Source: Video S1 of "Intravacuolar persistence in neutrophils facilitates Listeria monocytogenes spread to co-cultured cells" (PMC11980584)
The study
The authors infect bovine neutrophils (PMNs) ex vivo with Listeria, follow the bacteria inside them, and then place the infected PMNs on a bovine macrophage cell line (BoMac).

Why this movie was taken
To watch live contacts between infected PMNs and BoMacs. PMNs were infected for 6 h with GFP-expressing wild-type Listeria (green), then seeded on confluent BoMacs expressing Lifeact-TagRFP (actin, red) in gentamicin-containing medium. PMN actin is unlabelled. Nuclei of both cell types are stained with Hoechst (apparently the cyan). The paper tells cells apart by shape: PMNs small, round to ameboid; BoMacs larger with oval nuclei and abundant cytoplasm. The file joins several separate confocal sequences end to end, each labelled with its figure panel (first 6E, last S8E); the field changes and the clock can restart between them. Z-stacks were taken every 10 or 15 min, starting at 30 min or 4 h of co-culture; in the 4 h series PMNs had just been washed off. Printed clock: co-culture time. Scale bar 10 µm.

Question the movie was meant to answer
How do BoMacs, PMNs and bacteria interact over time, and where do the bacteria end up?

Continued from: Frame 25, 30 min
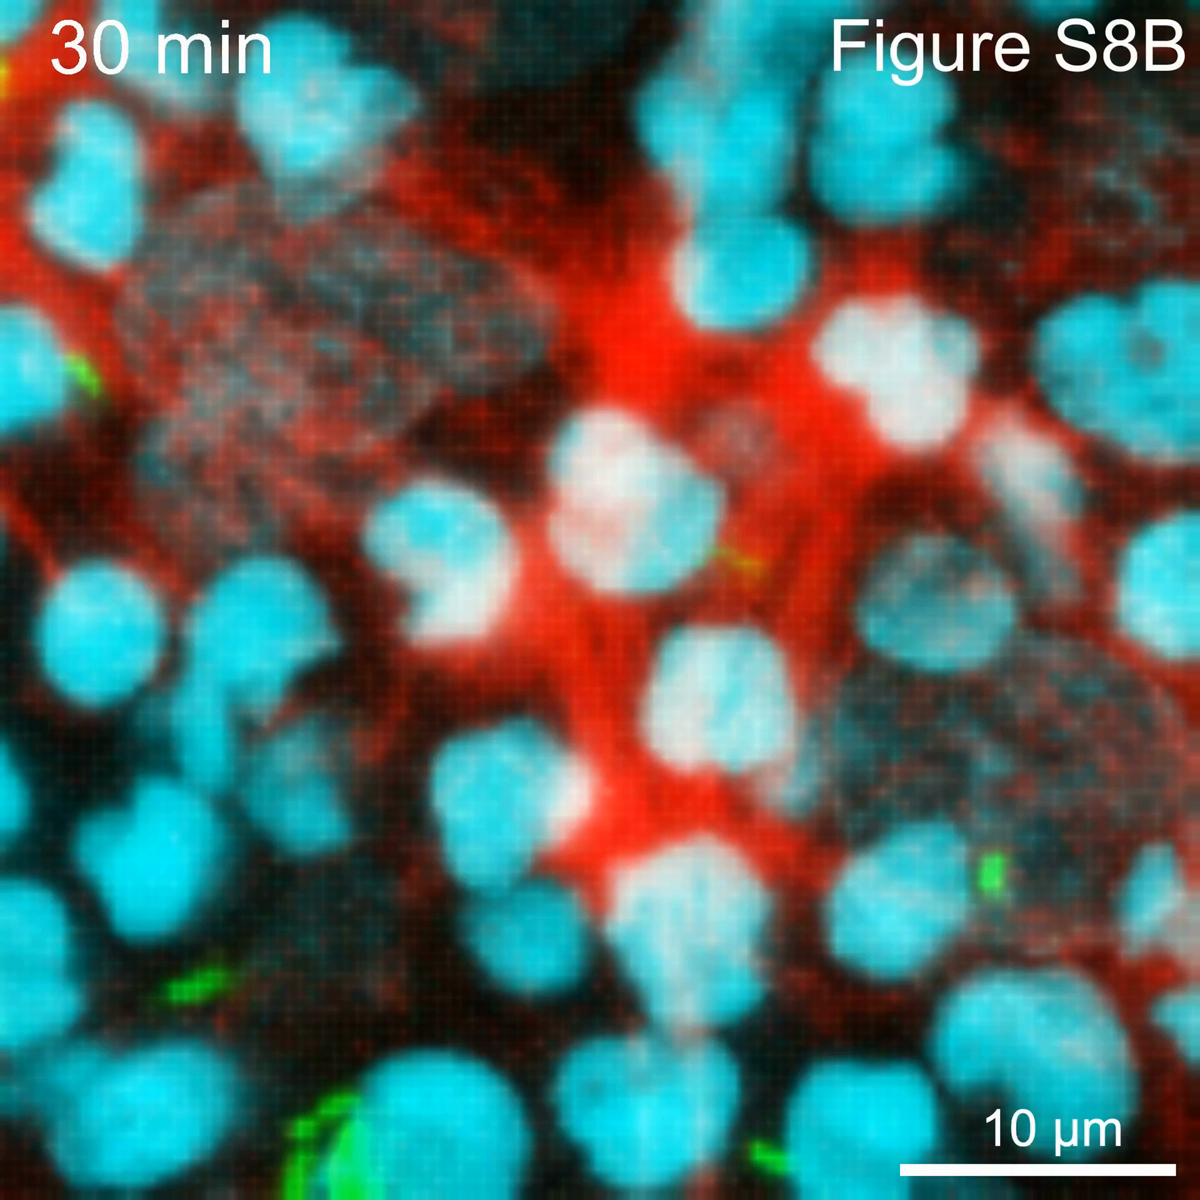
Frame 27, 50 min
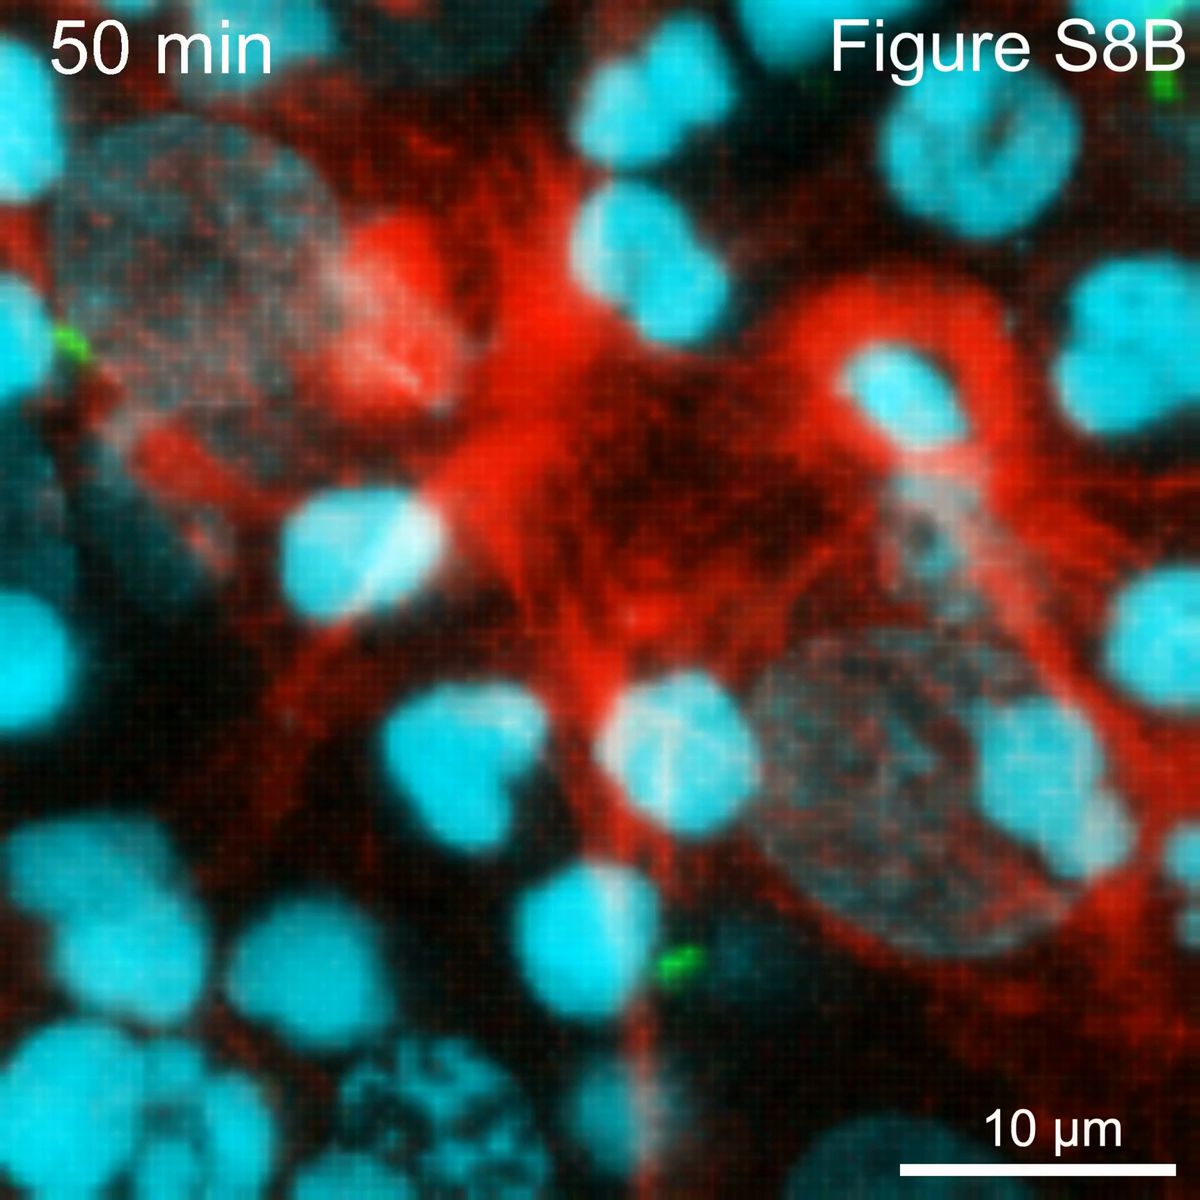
A macrophage has raised what looks like a phagocytic cup around a neutrophil. At 40 min Lifeact lay mainly along one side of a PMN nucleus near one of the large BoMac nuclei. By 50 min it forms a thick arch around a compact nucleus there, open toward a paler, mottled one. The pair may be two lobes of one PMN at different depths, or the pale one may be an engulfed cell breaking down. The arched PMN carries no visible Listeria, so capture does not seem to require a heavy bacterial load.

Most PMN nuclei over the central actin moved off, making multiple engulfment less likely there. The faint Hoechst-stained body that sat amid this actin is no longer there, and a Lifeact-rich body with faint Hoechst signal now abuts the other BoMac nucleus. If they are the same, a phagosome carrying PMN remains has moved about 6 µm inward within 10 min, still wrapped in actin.

The dim rod shifted about 4 µm by 40 min without a tail, then disappeared; killing or a depth change could explain that. The rod over the BoMac nucleus next to the cup first moved with its neighbouring PMN nucleus, favouring carriage in that PMN rather than transfer. The dense clump is also out of view, its fate unresolved.

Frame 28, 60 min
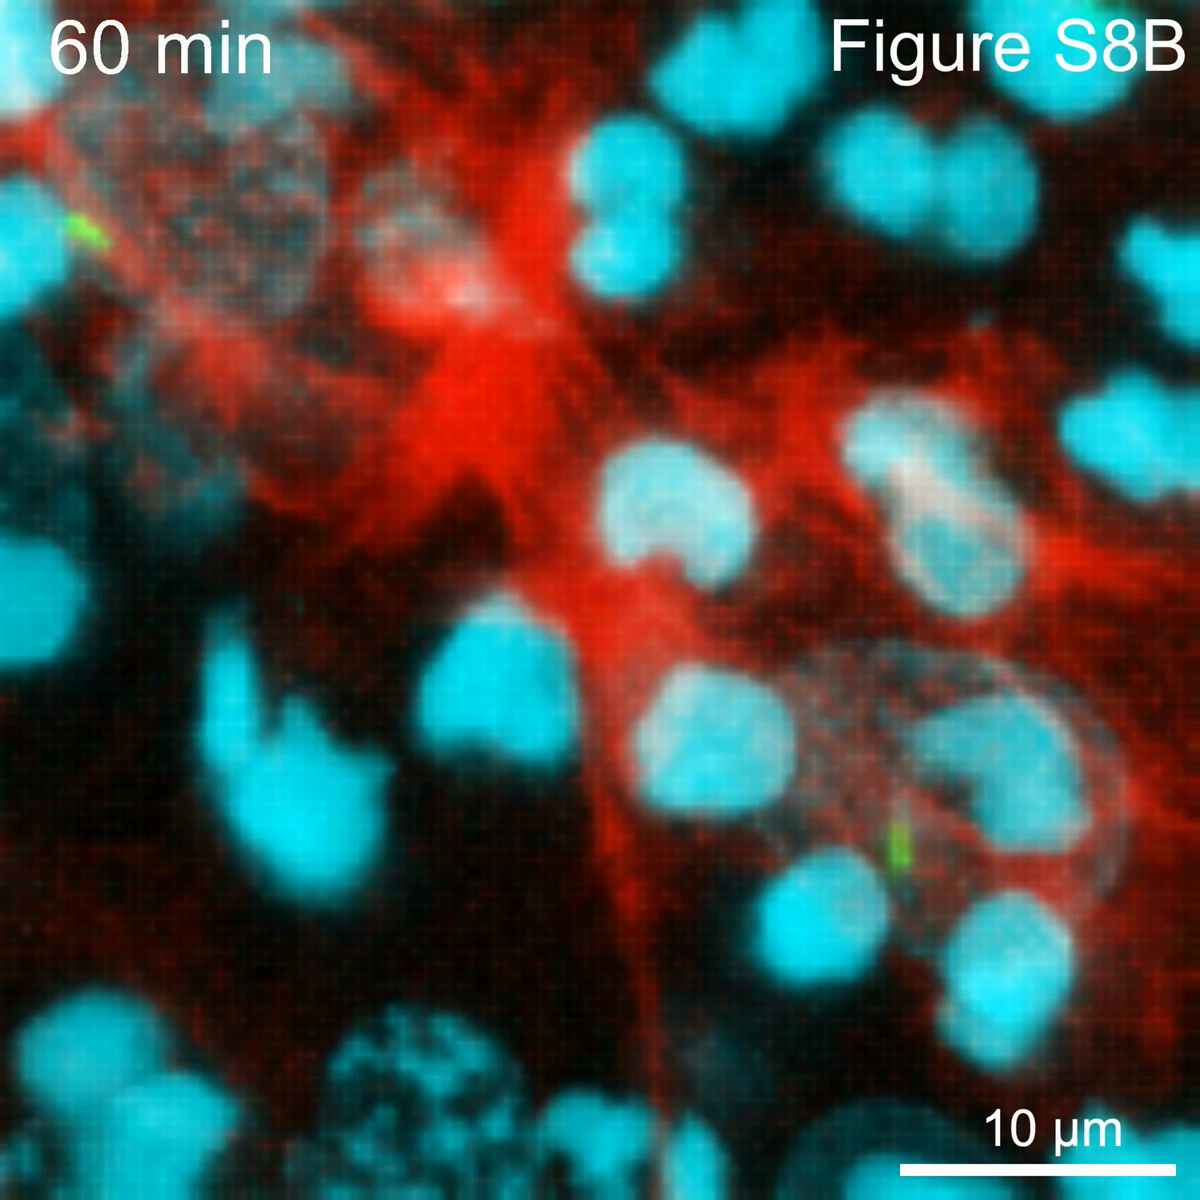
The macrophage has dismantled its cup-like arch, and the neutrophil inside it has hardly moved. The Lifeact arch is gone, leaving patches beside a PMN nucleus that now shows two smooth, joined lobes in nearly the same place. Loss of the actin arch is expected soon after a phagosome closes, but release fits equally well because the PMN border is unlabelled. The smooth lobes give no sign that this PMN is being broken down.

Beside the other BoMac nucleus, the body with faint Hoechst signal has lost Lifeact from part of its surface. That fits a phagosome shedding its actin coat around PMN remains.

A rod and the PMN nucleus beside it probably travelled about 9 µm together onto the nucleus of the BoMac that raised the arch. The rod near the other BoMac also kept its PMN neighbour. Neither has an actin tail, so carriage inside migrating PMNs explains both better than ActA-driven movement. Another PMN nucleus is drawn into points, probably deforming as that cell crawls.

A larger nucleus nearby, about 10 µm wide, has held coarse clumps of chromatin since 50 min. It looks like a BoMac in prophase, so dividing macrophages should not be mistaken for breaking neutrophils.

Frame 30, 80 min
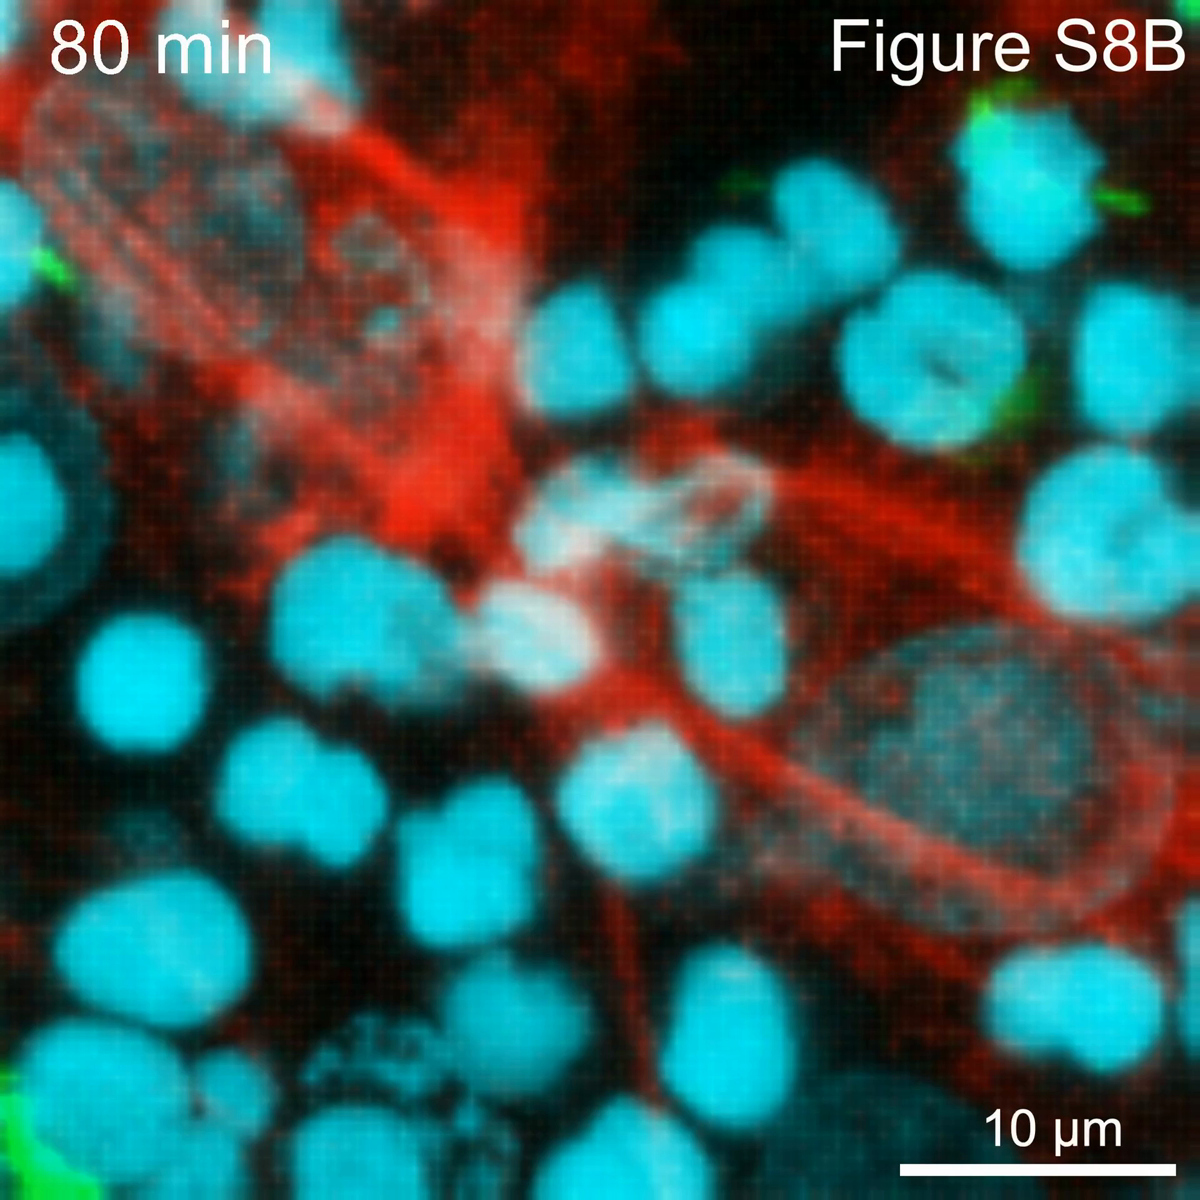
A neutrophil among the macrophage's central actin has a nucleus that is either breaking down or being strongly deformed. At 70 min one end of a pale PMN nucleus was thinned, and by 80 min this nucleus is streaked, with one lobe reduced to a thin outline overlapped by Lifeact. Early degradation of an engulfed cell would look like this, and so would lobes stretched at different depths as a PMN squeezes past. It may be the PMN that was under the arch, displaced by up to 10 µm, but 10 min gaps in this crowd leave its identity uncertain. If so, that PMN had not been firmly held.

Beside the other BoMac nucleus, the Hoechst-stained body has become a thin outline with small bright pieces in a Lifeact-poor space, consistent with a phagosome digesting PMN remains.

The rod had left the BoMac nucleus by 70 min, when GFP touched a nearby PMN nucleus; it was probably carried away, not transferred. More infected PMNs have arrived, one with rods on opposite sides of its nucleus. Macrophage actin now includes long cables, probably contractile fibres, but no bacterial tails.

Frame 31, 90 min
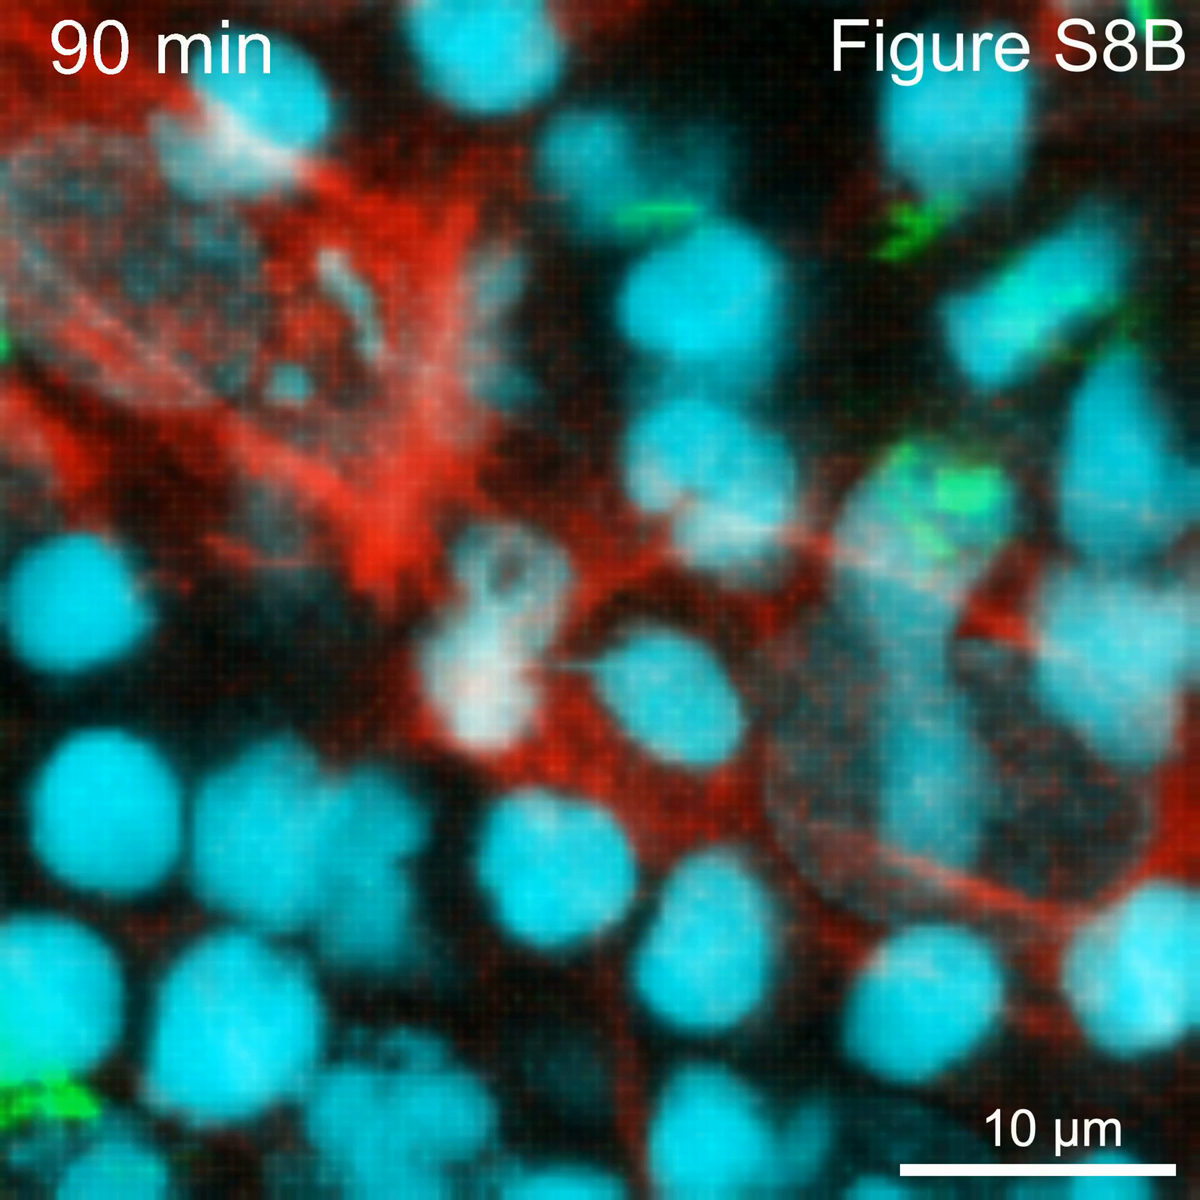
A heavily infected neutrophil has reached one of the large macrophages, bringing Listeria to its edge. A GFP clump now overlies one end of a pale, stretched PMN-like nucleus that extends roughly 12 µm across the BoMac nucleus. The infected PMN nearby at 80 min is a plausible source, and the 10 min interval favours delivery over bacterial growth. Lifeact lies beside this cell but forms no distinct cup, coat or tail, so it may be crawling over or under the macrophage rather than being engulfed.

Beside the other BoMac nucleus, the thin-outlined Hoechst body is now a narrow curved strip about 5 µm long and a separate speck. Continued digestion in a phagosome would explain this, but so would a collapsed remnant seen edge-on or at another depth. A GFP-negative bacterium is a further possibility for the strip.

Among the central actin, the streaked nucleus is probably now the hollow lobe joined to a dense, Lifeact-overlapped one. A fine Hoechst-stained strand reaches toward a smooth neighbouring nucleus, so these could be lobes of a single stretched PMN. Breakdown of that cell is therefore unproven.

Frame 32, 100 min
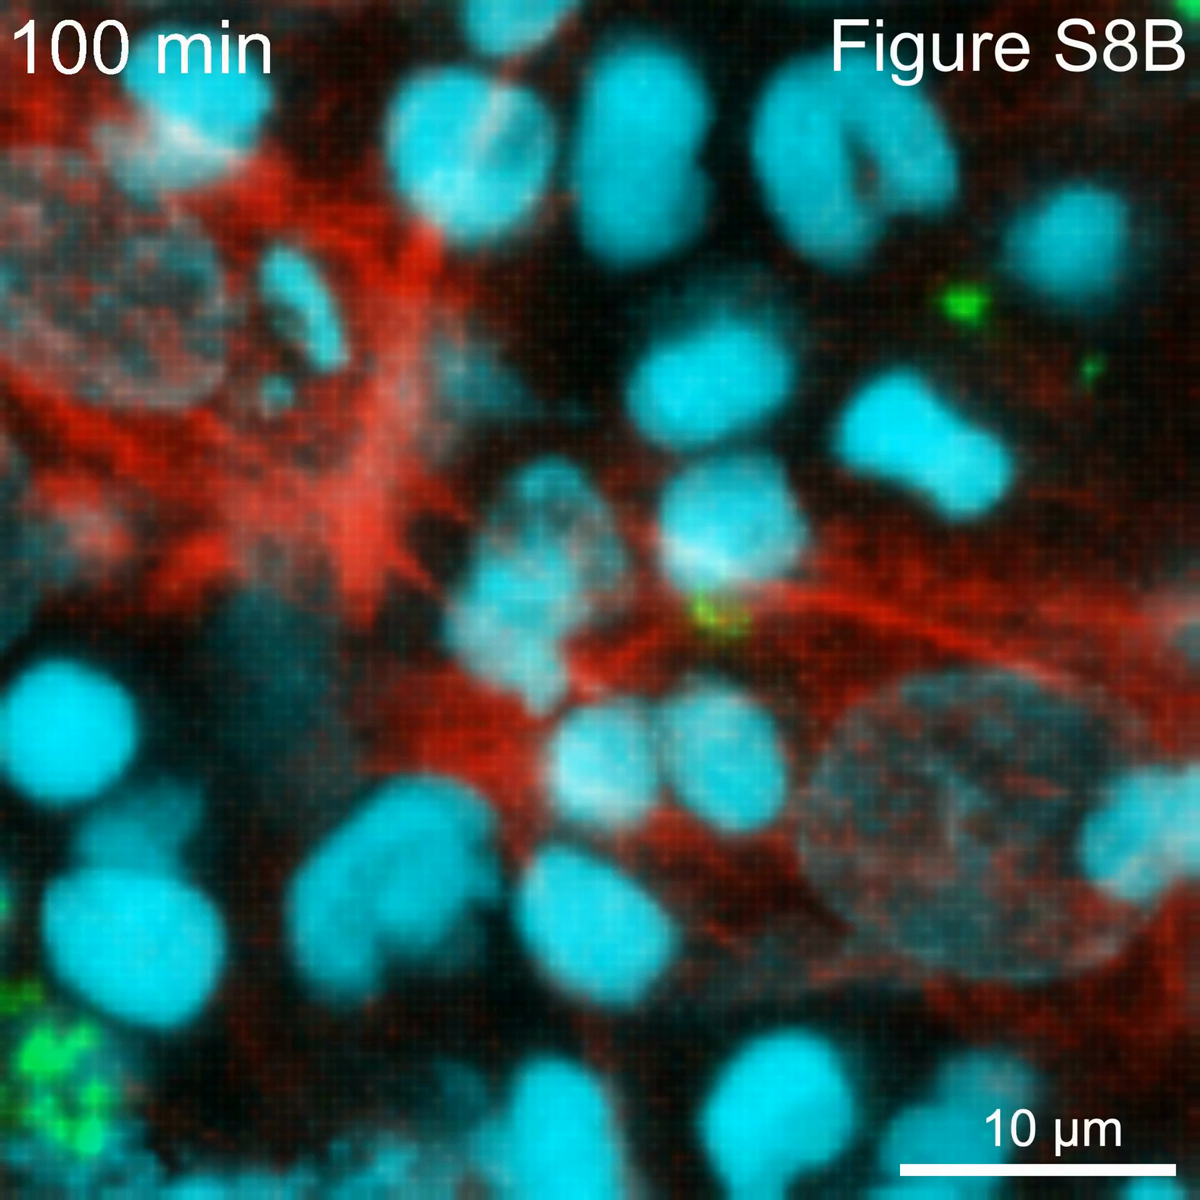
The macrophage has not kept the heavily infected neutrophil that was lying across it. The stretched PMN-like nucleus and its Listeria clump are both gone after 10 min, leaving the BoMac nucleus largely bare. Departure of an infected PMN explains their joint loss better than killing or digestion. A small GFP spot now overlaps a BoMac actin cable beneath a central PMN nucleus, making it a candidate for transfer, but the cable extends well beyond it and no tail forms.

Beside the other BoMac nucleus, the curved Hoechst-stained strip is still 5 to 6 µm long but broader and brighter, so it is not being lost at this pace. A change of depth or tilt probably accounts for the difference. Its place in the actin-rich cytoplasm fits a retained remnant.

Among the central actin, a mottled PMN nucleus persists without the fine strand seen at 90 min; moving neighbours leave its identity uncertain. At the edge of the field, far from these BoMac nuclei, Listeria form a larger clump, more likely delivered or brought into view than grown in 10 min.

